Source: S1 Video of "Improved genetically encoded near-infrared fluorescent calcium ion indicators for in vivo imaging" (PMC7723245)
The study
The authors engineer two variants of the near-infrared calcium indicator NIR-GECO1, called NIR-GECO2 and NIR-GECO2G, and test them in cultured cells, mouse brain slices, C. elegans and Xenopus laevis tadpoles.

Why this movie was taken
It tests NIR-GECO2G in a living vertebrate brain, without added biliverdin or heme oxygenase. mRNAs for NIR-GECO2G and the green indicator GCaMP6s were injected into one cell of two-cell embryos, so one lateral half of the animal expresses them. The stage 47 tadpole was paralysed, embedded in agarose and not stimulated. The light-sheet view is of the olfactory bulb. Magenta is NIR-GECO2G, an inverted indicator (dimmer when calcium rises); no green channel is seen in the frames checked. Volumes were taken every 3.0 s; the printed clock runs from 00:00 to 02:09 (read as min:s). The related figure is a projection through 45 µm; the movie is probably similar, but this is not stated, nor is whether drift correction was applied to it. Scale bar 30 µm.

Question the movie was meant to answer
Can NIR-GECO2G signal be seen in individual cells of the olfactory bulb, and does it change over time without stimulation?

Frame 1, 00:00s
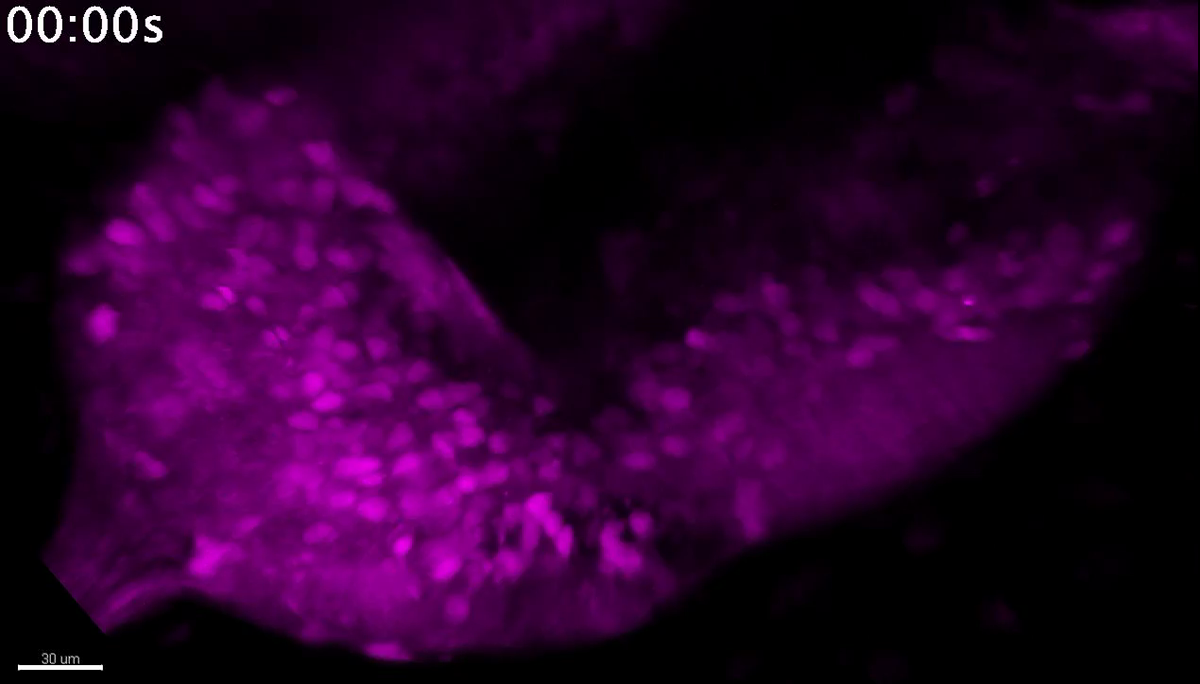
The tadpole's olfactory bulb is the first brain relay for smell: axons from nasal sensory neurons end in glomeruli, mitral cells carry the signal onward, and local interneurons, largely inhibitory, shape it. Even without an odour, such circuits are known to fire spontaneously; in mouse bulb slices most mitral cells discharge regularly or in bursts (PMC11275187). Each burst lets calcium into the neurons through voltage-gated channels and synaptic receptors. NIR-GECO2G reports this in reverse, so an active cell should dim and then recover as pumps clear the calcium. Its fluorescence requires biliverdin, a product of heme breakdown. None was added, so the signal here suggests that the tadpole's own supply is enough.

At this first time point, many rounded or oval cell bodies, mostly 7–10 µm across, stand out individually, crowded in the central region and continuing as a looser band along the other arm of the tissue. The smoother, cell-poor zone beside that band is probably neuropil, where processes are too fine to resolve, mixed with out-of-focus light. Cell types cannot be identified from shape alone.

Bright cells are consistent with low resting calcium, but they may simply hold more indicator or biliverdin, or lie at a favourable depth. One frame therefore cannot separate quiet from active cells; reversible dimming in individual cells would be the evidence to seek.

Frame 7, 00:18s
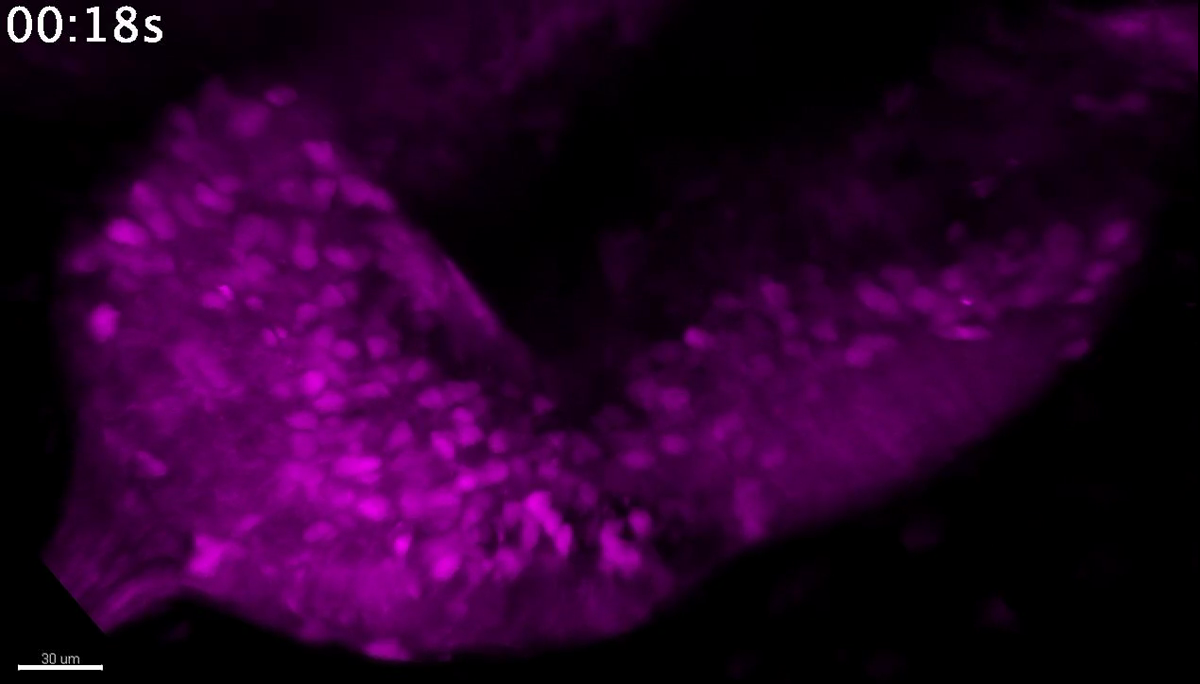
A few cells probably raised their calcium, while most of the olfactory bulb held a steady level. In the crowded central region, one of two touching cell bodies loses about a tenth of its NIR-GECO2G signal over these 18 s while its partner keeps its level. A sharper change comes in the last step: a cell about 20 µm from the cluster's large oval cell, toward the looser band, loses about a quarter of its signal between 00:15 and 00:18. A cell at the start of that band also dims in this step. Bleaching or a change in illumination should dim neighbours together, so the selectivity fits calcium entering individual neurons during spontaneous firing.

Two other cells dim and recover within the interval: one just below the large oval cell dips at 00:09 and is bright again from 00:12, and one near the lower margin dips at 00:06 to 00:09, recovers, then dims again at 00:18. Such short dips could be single bursts, whereas the touching cell's slow fade suggests a longer rise in activity. In mammalian cortical neurons NIR-GECO2G needs about 2 s to peak and 3 to 5 s to recover (PMC9277108), so 3 s sampling blurs anything briefer. The tissue also creeps by under a micrometre; a depth change could fade a cell, but it would less easily spare those beside it.

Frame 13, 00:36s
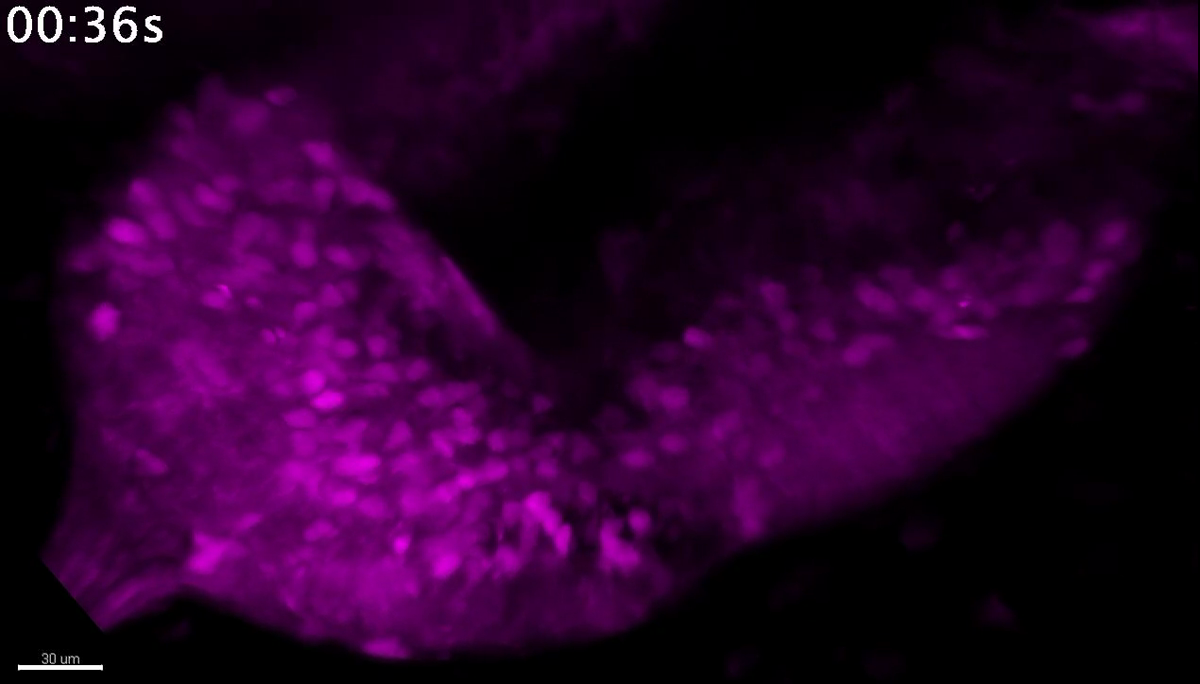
Calcium appears to be changing in individual neurons, each on its own schedule, while most of the bulb stays steady. The cell in the touching pair that faded earlier stays dim until 00:33, then regains strong NIR-GECO2G signal by 00:36 in the same position, beside a partner that changes little. The cell near the large oval cell that dropped at 00:18 stays about a quarter dimmer until 00:30, then largely recovers at 00:33. Loss and return at one place favour a real fall in calcium after a long elevation, with pumps and exchangers clearing it once firing slowed, and make bleaching or a depth shift less likely.

Just below the large oval cell, the lower cell does the opposite: it brightens at 00:21, drops sharply by 00:24 and remains about 30% below its peak through 00:36. That suggests calcium entered quickly and then stayed high, probably through continued firing. At the start of the looser band, the cell that dimmed at 00:18 is nearly back by 00:24.

These opposite changes show no sign of a shared burst across the bulb. The dim state may even be one cell's usual, tonically active level, with brightening marking a pause, perhaps from local inhibition; the movie so far cannot tell.

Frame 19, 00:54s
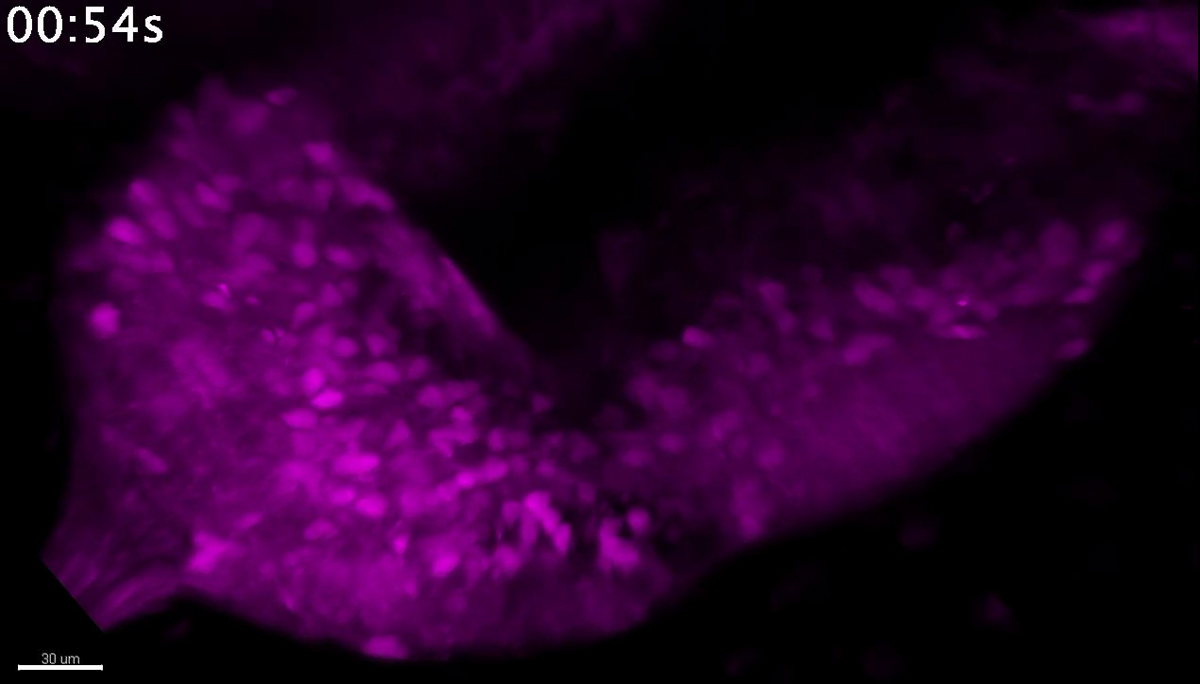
At least three neurons appear to be cycling between higher and lower calcium. The cell in the touching pair loses NIR-GECO2G signal from 00:39, stays dim from about 00:42 to 00:51, then is bright again at 00:54, while its partner changes far less. The lower cell brightens for a single time point at 00:39, dims by 00:42 and is bright again at 00:54. The cell near the large oval cell runs differently: brightest at 00:42, it falls in steps to a low at 00:51 and is still dim at 00:54, when the other two are bright. Calcium probably stays high while each cell fires, then falls when firing slows.

Recovery within one 3 s step makes slow clearance a less likely cause of the long dim phases. It is about as fast as the indicator itself is known to allow (3 to 5 s in mammalian cortical neurons, PMC9277108), so the calcium fall must be abrupt.

In the touching-pair and lower cells, bright periods are shorter than dim ones, so these cells may be mostly active, with intrinsic currents or local inhibition imposing the pauses. The mismatch among the three argues against tight coupling. At the start of the looser band one cell fades from 00:39, falls most by 00:48 and stays about a quarter dimmer, before the other two recover; its outline also changes, so depth may contribute. Most other cells hold steady.

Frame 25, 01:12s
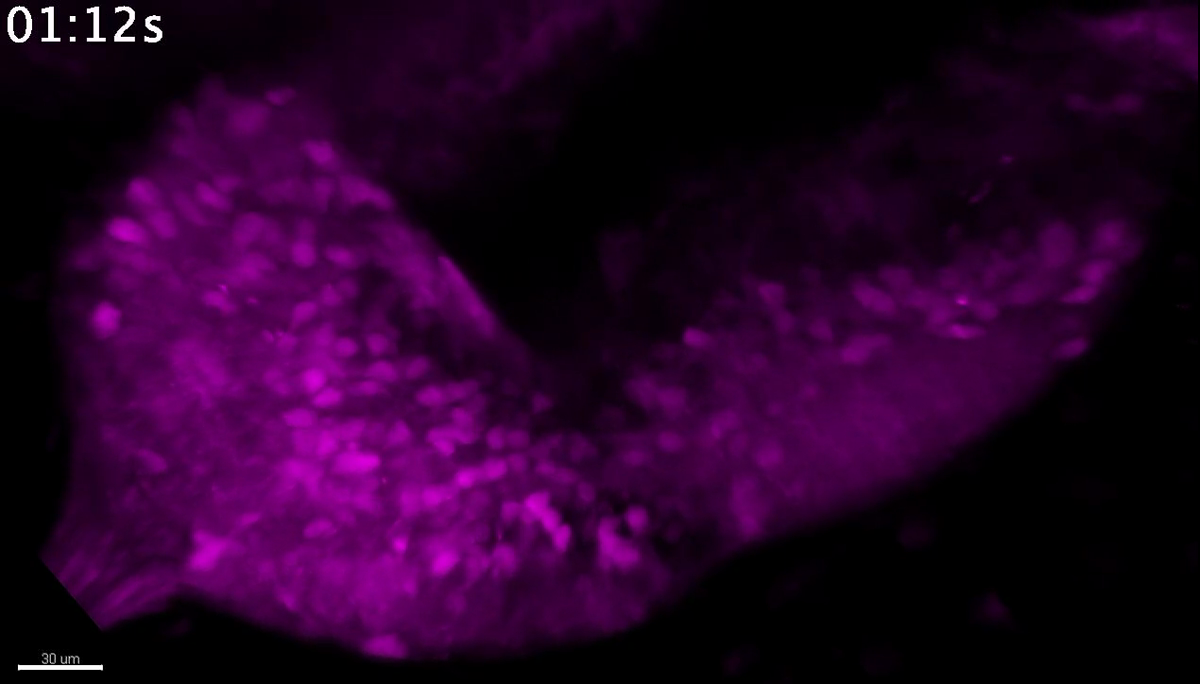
Calcium probably rises again in several neurons of the central cluster, at staggered times, while it falls in others beside them. The cell in the touching pair and the lower cell, both bright at 00:54, lose NIR-GECO2G signal together by 00:57. A third cell just below the pair starts to fade then, loses about 40% by 01:03 to 01:06, and is back near its usual level by 01:12. The cell near the large oval cell moves the other way, brightening from 00:57 to 01:03 before dropping by a third at 01:06.

The paired onset at 00:57 could mean a shared input, but chance alignment is as likely, because the cells then diverge: the pair cell partly recovers from 01:09, while the lower one is half-bright at 01:03 to 01:06 and reaches its dimmest level so far at 01:12. Between the third cell and the large oval cell, a softly outlined cell gains almost half its signal from 01:03 to 01:12, just as its neighbour, about 15 µm away, is dimmest. Opposite changes so close together are hard to get from illumination or bleaching, and fit separate control by each neuron's currents and inputs.

The pair's brighter partner and most other cells change little, with no bulb-wide wave. Tissue signal has fallen only about 6% since the start, slowly, as mild bleaching or drift would produce.

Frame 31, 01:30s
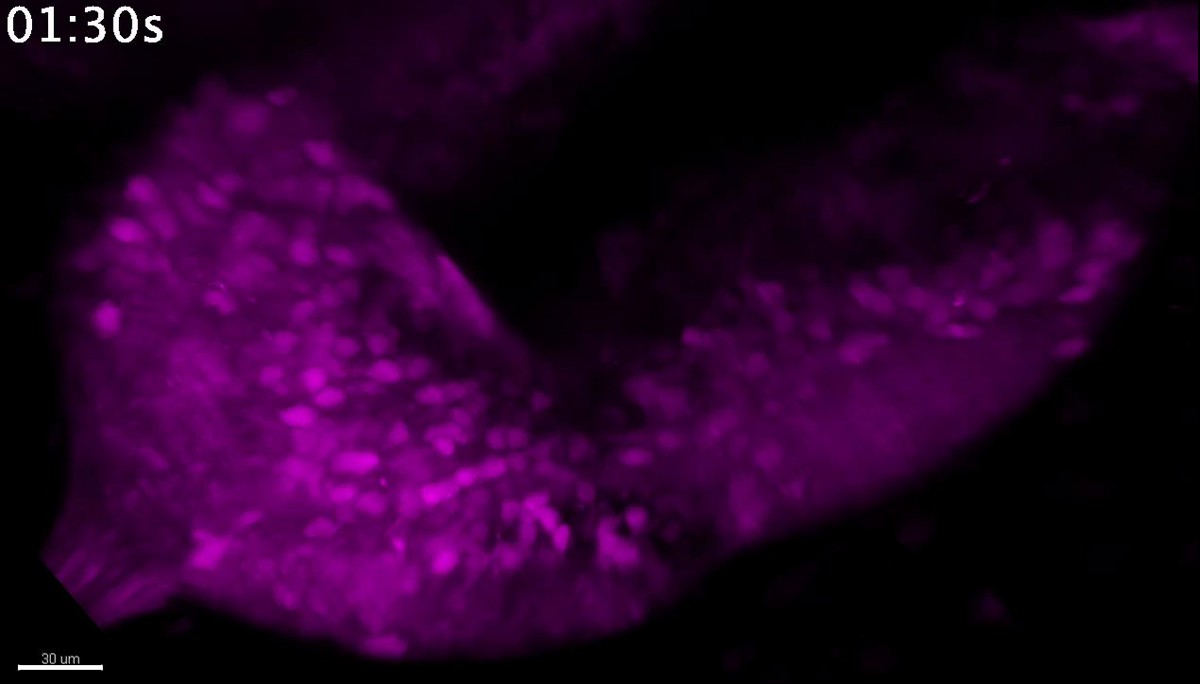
Calcium probably falls in several neurons of the central cluster, at different times, as their spontaneous firing weakens. The third cell, just below the touching pair, which had dimmed deeply at 01:03 to 01:06, keeps brightening past its earlier level by 01:21 and stays about a fifth brighter than in the first minute through 01:30. Its whole recovery takes about 15 s, longer than the indicator's own recovery, so calcium was probably cleared gradually as firing waned. The lower cell stays at its dimmest until 01:21 to 01:24, then regains about a third of its signal by 01:27. Farther along the cluster, a cell in a short oblique row brightens steadily and is strongest at 01:27 to 01:30.

Meanwhile the softly outlined cell beside the third one, bright at 01:12, fades slowly. The staggered and opposite timing again suggests local control, through each cell's own currents or inhibition, rather than one shared pause.

Where the looser band begins, one elongated cell is also brighter at 01:27 to 01:30 than at 01:12, consistent with calcium falling there. Its shape and apparent position differ too, so a slight depth shift could contribute.

The large oval cell and most cells along the band change little. A general gain in brightness is therefore unlikely.

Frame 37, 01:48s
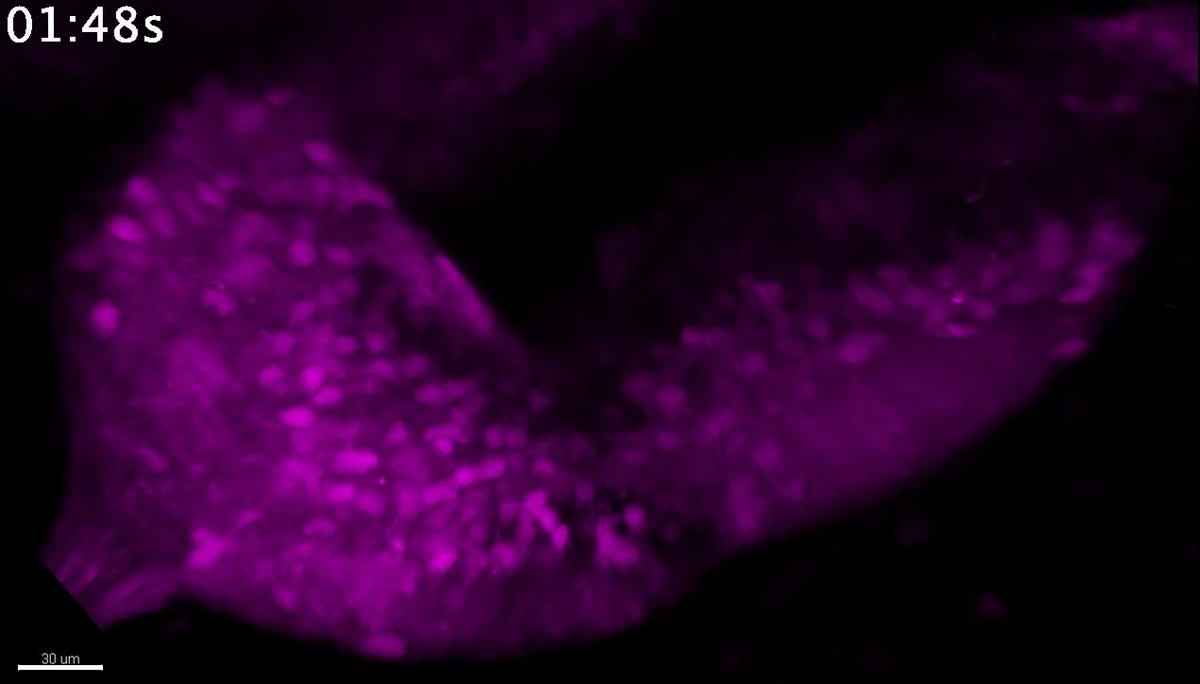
Calcium probably rises again in some neurons that had just brightened, so their quiet spells appear temporary. In the short oblique row, the cell that was strongest at 01:30 loses NIR-GECO2G signal at once by 01:33, then drifts down to about a fifth below its peak by 01:48. In the upper part of the cluster, a cell bright at 01:30 fades more gradually and is barely distinct by 01:48, and the softly outlined cell between the third cell and the large oval cell returns to its first-minute level. Renewed firing would reopen voltage-gated calcium channels and produce such falls. The third cell, below the touching pair, stays bright throughout, so its quiet spell lasts.

Just below the large oval cell, the lower cell and its neighbour change out of step. The lower cell, which has been recovering since 01:24, peaks at 01:42 to 01:45 and drops by about a fifth at 01:48, just as its neighbour brightens. A slow climb followed by an abrupt fall fits calcium clearing during a pause and then entering quickly as firing resumes, and the mismatch again argues for local control.

The elongated cell at the start of the looser band dims by about a quarter, mostly by 01:39, but nearby cells change outline too, so a small depth shift may contribute. The large oval cell and most other neurons change only by the slow decline shared across the tissue.

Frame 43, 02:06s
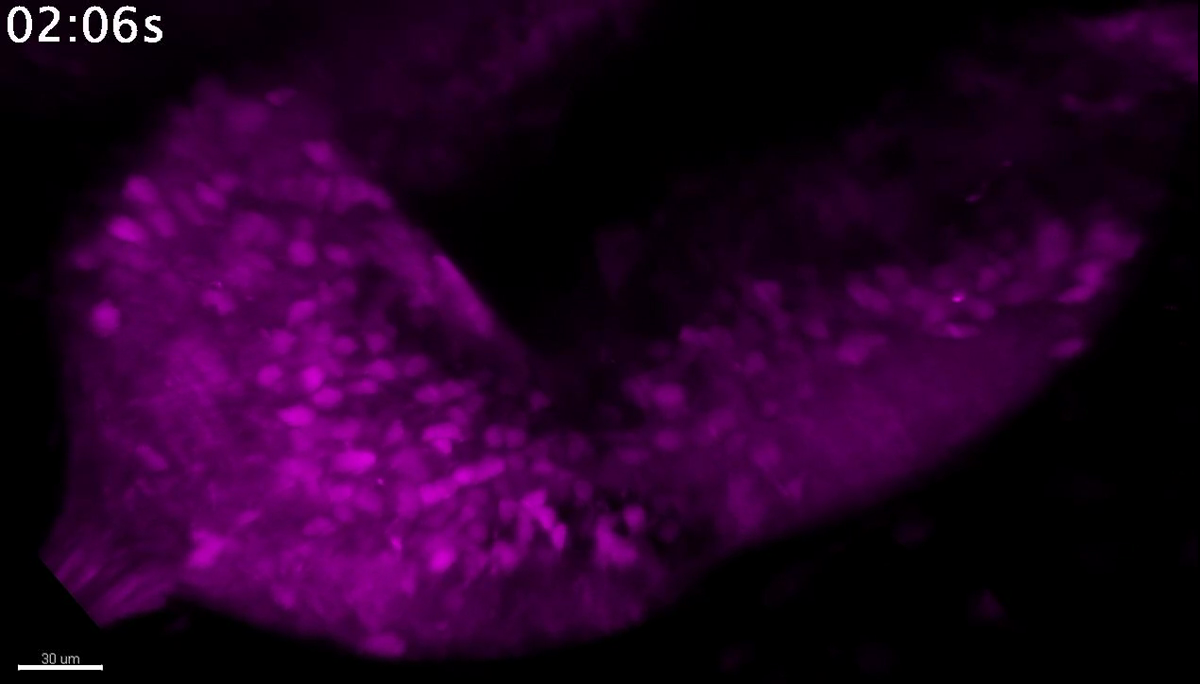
The cell of the short oblique row nearest the large oval cell probably goes through a second quiet spell, while most of the bulb keeps its level. It was bright at 01:27 to 01:30 and had dimmed since; now it gains NIR-GECO2G signal from 01:54, peaks at 02:00 about a fifth above its 01:48 level, and partly dims by 02:03. Falling firing followed by renewed calcium entry would produce this, and the repeat, 30 s after the first, at the same place, makes a chance depth shift less likely. Its neighbours in the row barely change, so its own currents or local inhibition remain the likelier control than a shared input. The cell beside the large oval cell, toward the looser band, is dimmest at 02:00, just as this one peaks.

Where the looser band begins, the elongated cell brightens only briefly around 02:00. Another cell there, dim since about 00:48, is brighter by 02:06 than at 01:48. Calcium may have fallen there, but outlines also differ, so a depth shift remains possible.

After two minutes the tissue has lost about 9% of its signal gradually, and the large oval cell a similar share. NIR-GECO2G is known to bleach fairly quickly (PMC9277108), and slow drift of 2 to 4 µm may add to this. The steady cells could be quiet, firing constantly or changing too little for this indicator to show.

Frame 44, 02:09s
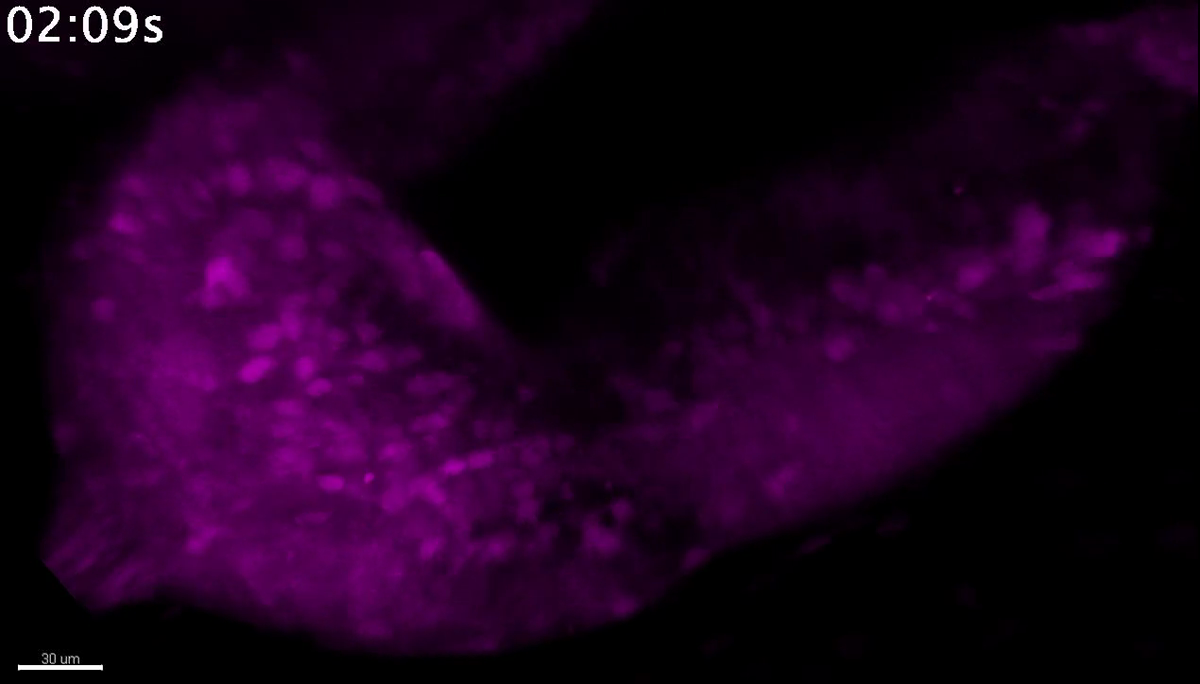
The olfactory bulb tissue has probably moved, or a different depth of it is being sampled, so this last 3 s step says little about calcium. Many neurons of the central cluster fade together, including the large oval cell that had held steady for two minutes, while differently shaped bodies appear along the upper cluster. The tissue margin and the far end of the looser band also shift by several micrometres. A bulb-wide calcium rise would dim NIR-GECO2G in many cells, but it would not displace tissue or reveal other cell bodies. A small residual muscle contraction, slippage in the agarose or an altered final volume could do so; a calcium change hidden underneath cannot be excluded.

This shows how easily depth can mimic activity, weakening the readings from the elongated cell in the looser band. The stronger evidence for spontaneous calcium changes remains the repeated, reversible dimming of single cells in place beside steady neighbours, though no spike recording confirms it.

